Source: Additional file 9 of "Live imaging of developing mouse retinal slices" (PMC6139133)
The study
The authors set up a way to culture 200 µm vibratome slices of early postnatal mouse retina, held in agarose against a glass-bottom dish, and film them in cross-section on an inverted confocal microscope. They test it on dividing progenitor cells and on young neurons.

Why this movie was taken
It is a test of the method on retinal neurons, the horizontal cells, at postnatal day 2 (P2). The mouse is Cx57-iCre; Rosa26R-mTmG, with no treatment. Horizontal cells in which Cre has acted carry membrane-bound eGFP (green), which outlines the cell body and its processes (neurites); the rest of the retina, without recombination, carries membrane-bound tdTomato (red/orange). Single panel. Z-stacks of 19 images, 19.90 µm thick, every 10 min from 0 to 460 min (clock printed at top left); how each stack was flattened for this movie is not stated. Scale bar 20 µm. Retinal layers are not labelled in the frames.

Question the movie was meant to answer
What, if anything, do the cell bodies and neurites of horizontal cells do over several hours in a cultured slice?

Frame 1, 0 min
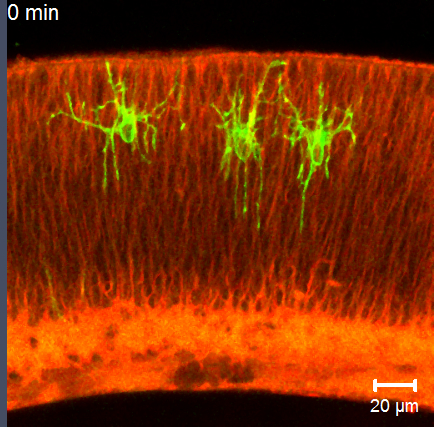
The slice shows a P2 mouse retina in cross-section, about 160 µm deep and still building its layers. Its thin outer edge is probably the apical surface, where progenitors divide. Below lies the neuroblastic layer, whose tdTomato membranes run radially because progenitors and young neurons are slender and packed side by side. The dense tdTomato band on the inner side fits the inner plexiform layer, crowded with neurites; the dark gaps within and beneath it are probably cell bodies, including ganglion cells.

Three eGFP-labelled horizontal cells sit roughly 35–45 µm below the apical surface, near the presumptive outer plexiform layer. In the adult, horizontal cells spread flat there and feed inhibition back to photoreceptors. In other studies, young ones first grow transient vertical neurites, thought to sense like neighbours and help space the cells, then keep mainly lateral arbors.

These cells look caught in that immature phase: each is multipolar, with branches sideways, toward the apical surface and inward, some inward ones reaching about 40 µm. The middle cell's thick apical process bends sideways just short of the surface. The two closer cells' arbors nearly meet, though overlap in depth could mimic contact.

The time-lapse will test whether neurites extend, retract or stay put, and whether somata shift. One frame cannot tell growth from pruning.

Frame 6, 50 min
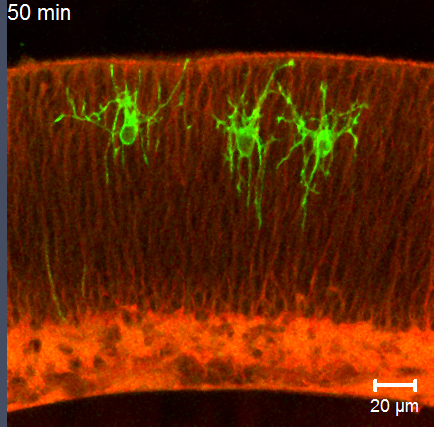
The horizontal cells are remodelling their neurites within tens of minutes while their somata shift by no more than about 3 µm. Growth and loss occur side by side. The cell nearest the middle one gains an oblique branch inward and toward it: absent at 0 min, it already spans nearly its full 18–19 µm at 10 min, then thickens but hardly lengthens, so it either shot out fast or slid into the stack. The same cell adds side twigs to its persistent inward neurite. The isolated cell shortens one of its two long inward neurites by about 8 µm, while its oblique apical branch, faint near the surface at the start, thickens all the way up to it. The middle cell keeps its longest inward neurite as neighbouring ones shorten; its apical process straightens and ends in a swollen tip at the surface.

Such selective turnover fits exploration, probably by actin-driven protrusion with microtubules stabilising some branches. Whether neighbour contact guides it remains open. The changing tdTomato texture suggests some focal drift, so faint branches could be moving in or out of the stack. The small soma shifts do not establish migration.

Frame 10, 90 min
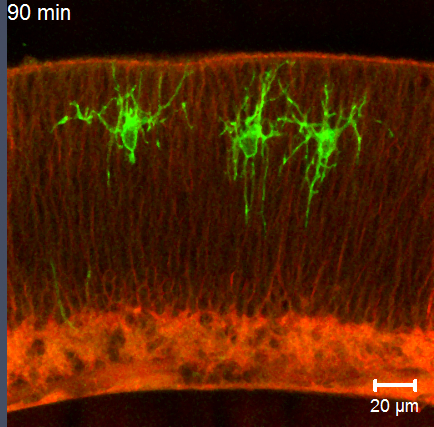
The horizontal cells keep exploring, and single neurites both advance and withdraw without moving the cell bodies. The middle cell's longest inward neurite thins, shoots out about 10 µm between 70 and 80 min, then loses about half of that gain or more by 90 min. A second inward neurite of the same cell gains more than 10 µm and now ends in a swelling, perhaps a growth cone. The cell beside it also extends its main inward neurite, then draws it back.

Apically, the middle cell loses the swollen tip it held at the surface until 70 min, while other branches rise beside the process. The thinned shaft still reaches the surface, so the cell keeps this process even as its end shrinks. The isolated cell has lost most of its short inward branches; its soma tapers into a stubby swelling at the inner pole, possibly a new neurite or the start of soma movement. Soma shifts of 2–3 µm are comparable to tissue drift.

Between the two closer cells, the neighbour's swollen-ended lateral branch advances about 5 µm by 70 min until it lies almost against the middle cell's arbor, and the middle cell extends a thinner branch the other way, without visible mutual withdrawal.

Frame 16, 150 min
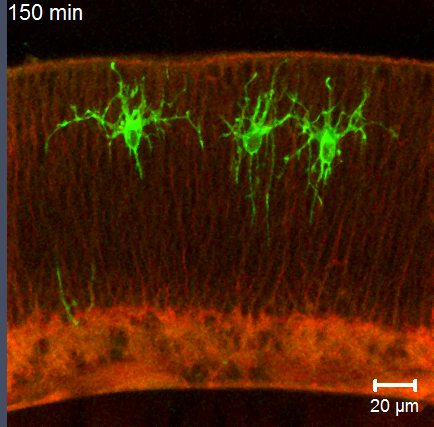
The isolated horizontal cell now settles what its inner-pole swelling was: it is building a new neurite, not moving its soma. The stub lengthens from about 110 min and becomes a tapered inward process, roughly 15 µm long at 150 min, while the soma stays at its depth. The cell meanwhile loses its older thin inward neurite. Its oblique branch to the surface fades, and another apical branch now ends in a swelling there. Its lateral branches reach farther on both sides and curve inward at their ends.

The middle cell's swollen-tipped inward neurite thins from about 140 min, while the neurite beside it advances a few µm. The neighbour's inward process drops back about 5–10 µm by 120 min, reappears by 130 min and is again a few µm shallower by 150 min, though drift in depth could contribute.

The neighbour's lateral branch toward the middle cell meets a stout lateral stub of that cell, so from about 100 min, and clearly by 150 min, the two arbors look continuous. Whether they touch, and whether repulsion follows, remains unclear. The arbors are still mixed, so a lasting shift toward lateral branches is not established.

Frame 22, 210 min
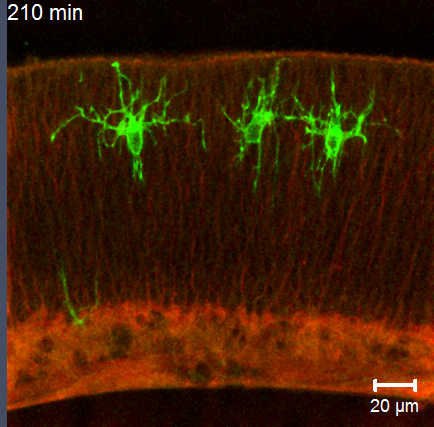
The two closer horizontal cells now prune their inward neurites while keeping much of their lateral arbors. The middle cell's two longest inward neurites persist until 170 min, then shorten together, most quickly by 190 min, and end about 12 and 19 µm shallower; some 5 µm of this matches an apical shift of the soma itself. The neighbour's deepest inward neurite loses roughly 12 µm, and its swollen-tipped oblique branch fades almost completely between 180 and 200 min. This is the first sustained hint of the known loss of transient vertical neurites, though apical branches remain and the neighbour's apical process lengthens.

The neighbour's lateral branch straightens and thickens into an apparent bridge to the middle cell by 200 min, then shows a gap beside the middle cell by 210 min. Contact followed by withdrawal is possible, but thinning or overlap in depth could look the same.

The closer somata shift apically by about 3–5 µm while the isolated soma lengthens and its inner pole moves 2–3 µm inward, so uniform slice drift cannot explain these shifts. The isolated cell keeps its swelling at the surface, and its inward process broadens and then splits into two tips.

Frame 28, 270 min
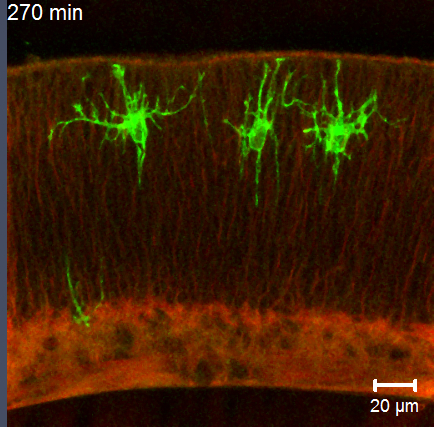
The horizontal cells now redirect lateral branches toward the apical surface, so the lateral arbor is not yet fixed. From 220 min, the isolated cell's branch facing the middle cell raises its bend about 20 µm, trailing a thin inward thread. It may be pulled up or may sprout from the bend. The neighbour's branch toward the middle cell also turns apically, and the apparent bridge thins to a thread by 240 min and is lost by 250 min, leaving its segment attached to the neighbour. The turn would fit repulsion after contact, but the isolated cell turns with no visible partner.

The neighbour keeps pruning inward: a thin neurite probes deeper until 230 min, then fades almost to nothing, while its apical process nears the surface. The middle cell regrows its inward neurite by about 9 µm after 240 min, weakening the earlier hint of sustained loss.

The middle soma moves inward by 3–4 µm, while the isolated one turns back and moves apically by about 5 µm, mostly after 230 min. Opposite directions argue against uniform drift, so the somata can reverse within an hour or two. The isolated cell's process at the surface thickens over the same period.

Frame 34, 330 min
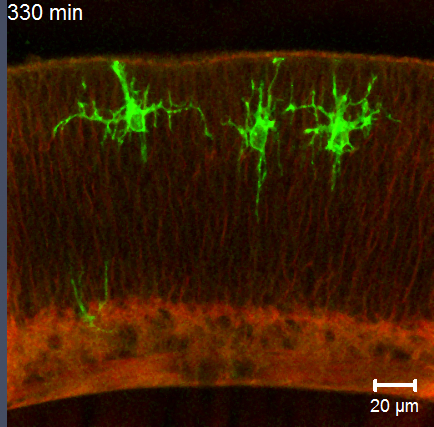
The isolated horizontal cell now moves its soma toward the apical surface: the cell body rises another 5–6 µm, mostly by 310 min, and comes to lie level with its lateral branches, below which it had hung. The apical surface stays in place and the two closer somata hold their depth, so this is not drift of the whole slice. Its apical process thickens to the surface as its inward tip ends about 11 µm shallower, roughly half of which is the soma's own rise. The process might pull the soma up, but the frames do not show force.

The horizontal cells also reverse the apical turn of their lateral branches within about 30 min, so that redirection was a brief excursion. The isolated cell's raised bend drops from 280 min and lies nearly level by 300 min, while the inward end stays attached and roughly in place. This favours a flexing branch over a sprout from the bend. The neighbour's branch also levels out, ending in a swelling beside the middle cell's arbor, which weakens the case for lasting repulsion.

The middle cell's inward neurite shoots out mainly after 290 min, gains about 13 µm by 310 min, then loses roughly half; the neighbour's does the same on a smaller scale.

Thin eGFP-labelled processes near the inner plexiform layer also change, but their parent cell is unseen.

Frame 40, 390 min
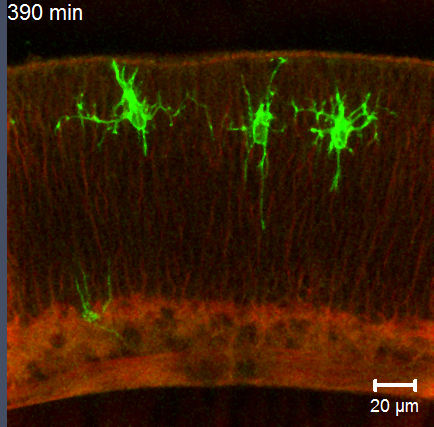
The horizontal cells are pruning fine side twigs and thinner neurites while extending or holding a few main ones, so remodelling continues without a collapse of the inward arbor. The middle cell's main inward neurite advances about 4 µm, mostly by 360 min, and develops a swelling or short side branch partway along. On its far side from the neighbour, a second inward neurite lengthens slightly until 390 min, whereas the inward neurite facing the neighbour fades by about 350 min, so loss is selective rather than general. Its hooked apical tip stays at the surface while another apical branch grows nearby.

The neighbour does the opposite apically: its process to the surface thins at about 360 min and has lost its outer 9–10 µm by 390 min, while its inward neurite holds its depth. Its lateral tip backs off only about 3–4 µm from the middle cell, too little to establish repulsion.

The isolated cell's lateral branch seems to break at 350 min, but a thin thread links it again by 360 min. It probably thinned below detection or left the stack briefly rather than severing. All three somata edge apically by about 1–3 µm; in the isolated cell this continues its earlier rise, more slowly.

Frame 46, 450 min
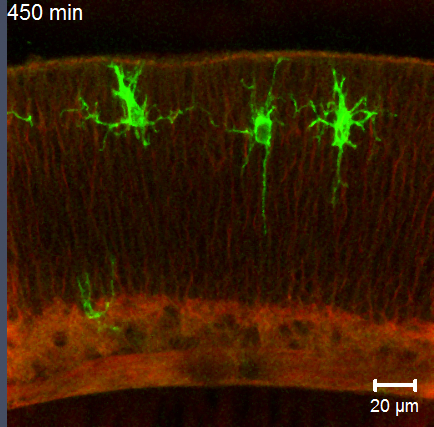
The horizontal cells are still exploring after seven hours. The neighbour reverses its apical loss: a process regrows about 6 µm by 400 min, then creeps to roughly 9 µm and forks just short of the surface. Its inward neurite gains about 7 µm, mostly by 410 min, and buds a small side twig, so one cell can extend in both directions at once.

The middle cell's main inward neurite holds its depth after a brief advance of about 5 µm and loses its swelling, while the one beside it shortens. The isolated cell's inward process thins and lengthens until 420 min, then retracts below its starting length.

The isolated cell's branch toward the middle cell levels again, leaving their tips about 5 µm apart. On its other side, a process from an unseen cell, probably another horizontal cell, enters at the same depth and grows about 9 µm toward it, mostly after 410 min. Lateral arbors are thus approaching without proven contact. The somata barely move.

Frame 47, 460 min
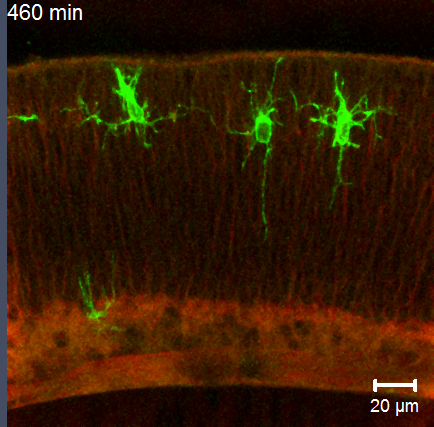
The horizontal cells are still remodelling at the last time point, with small changes over these 10 minutes. The middle cell's main inward neurite gains about 3 µm, and the neighbour's gains 1–2 µm and keeps its side twig. The neighbour's apical process shrinks one arm of its fork and dips slightly. The process from the unseen cell advances about 3 µm toward the isolated cell and straightens. The middle cell's lateral branch now appears to turn apically beside a tdTomato-labelled radial process; it may be following that membrane, though overlap could look the same. The facing tips stay about 5–6 µm apart.

Over 460 minutes, the neurites repeatedly extended, retracted and bent. The somata end about 8–10 µm nearer the apical surface, while that surface shifted by less than 1 µm. The isolated soma took the most striking path, about 5 µm inward until 200–220 min and then about 15 µm apically, whereas the two closer ones moved in small steps. This fits late positioning of the cell bodies, though the cause of the movement is not visible. Inward and apical branches persist, so this window shows exploration, probably cytoskeleton-driven, rather than completed refinement to a lateral arbor. Contact-dependent repulsion remains unproven.

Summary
These three horizontal cells remodel their neurites throughout, apparently still exploring before a flat lateral arbor forms. At 0 min each is multipolar, with apical, lateral and inward branches. By 90 min the isolated cell has lost most short inward branches; by 150 min it has built a new inward neurite, which later shortens to a stub. The middle cell's inward neurites shorten between 170 and 210 min, but one regrows after 240 min and is long at 390 and 460 min. The neighbour's lateral branch reaches the middle cell's arbor, looks continuous with it from about 100 to 200 min, then separates. Lateral branches turn apically around 220–270 min, then level by 300–330 min. The neighbour loses its process to the surface by 390 min and regrows one, nearly to the surface, by 450 min. Actin and microtubule dynamics probably drive this.

The somata also move. The isolated one sinks about 5 µm by 200–220 min, then rises about 15 µm; the other two end about 8 µm closer to the surface.

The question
The movie answers largely. Neurites clearly grow, retract, bend and regrow over tens of minutes to hours: compare the isolated cell's inward side at 0, 90, 270 and 460 min, and the middle cell's main inward neurite at 270, 390 and 460 min. Single disappearances could be branches leaving the stack, but repeated, opposite changes in neighbouring branches are convincing remodelling.

The cell bodies stay in the outer retina, do not divide, and end 8–10 µm nearer the apical surface. That surface shifts by less than 1 µm and the surrounding tdTomato membranes by roughly 0–3 µm, so slice deformation explains only part. The sideways soma shifts, in contrast, largely follow the tissue, which slides about 7–9 µm. In other studies mouse horizontal cells turn their radial neurites lateral between P3 and P5 (PMC7237215), so no completed switch is expected here, and none is seen.

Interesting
1. The isolated soma reverses from sinking to rising at about 220 min and climbs roughly 10 µm by 320 min, just as its process at the surface thickens. Apical anchoring might pull the soma outward; the movement is clear, the pulling a guess, and tilting of the cell in depth is possible. In zebrafish, multipolar horizontal cells migrate apically with changes of direction (PMC9208757). Laser-cut the process and watch for soma recoil, with and without myosin or microtubule inhibitors.

2. The two closer cells seem to separate their territories. In a companion movie of the same cells, the overlap of the authors' outlines falls from about 440–490 µm² at 80 min to about 110 µm² at 380 min and nearly zero from 400 to 440 min. This fits the transient tiling proposed for mouse horizontal cells (PMC11440617), but the outlines extend beyond the membranes, so contact-driven repulsion is unproven. Their spacing also grows by about 3 µm. Test by ablating one neighbour.

3. A thin eGFP-positive radial process lies just outside the presumptive inner plexiform layer from 0 min; it branches at the layer's outer border from about 150 min and sends a process along it by 330 min. It moves sideways with the tissue around it. It could be an amacrine cell with Cre activity, a misplaced horizontal cell, or a cell drifting into the stack. Stain the filmed slice for horizontal and amacrine markers.

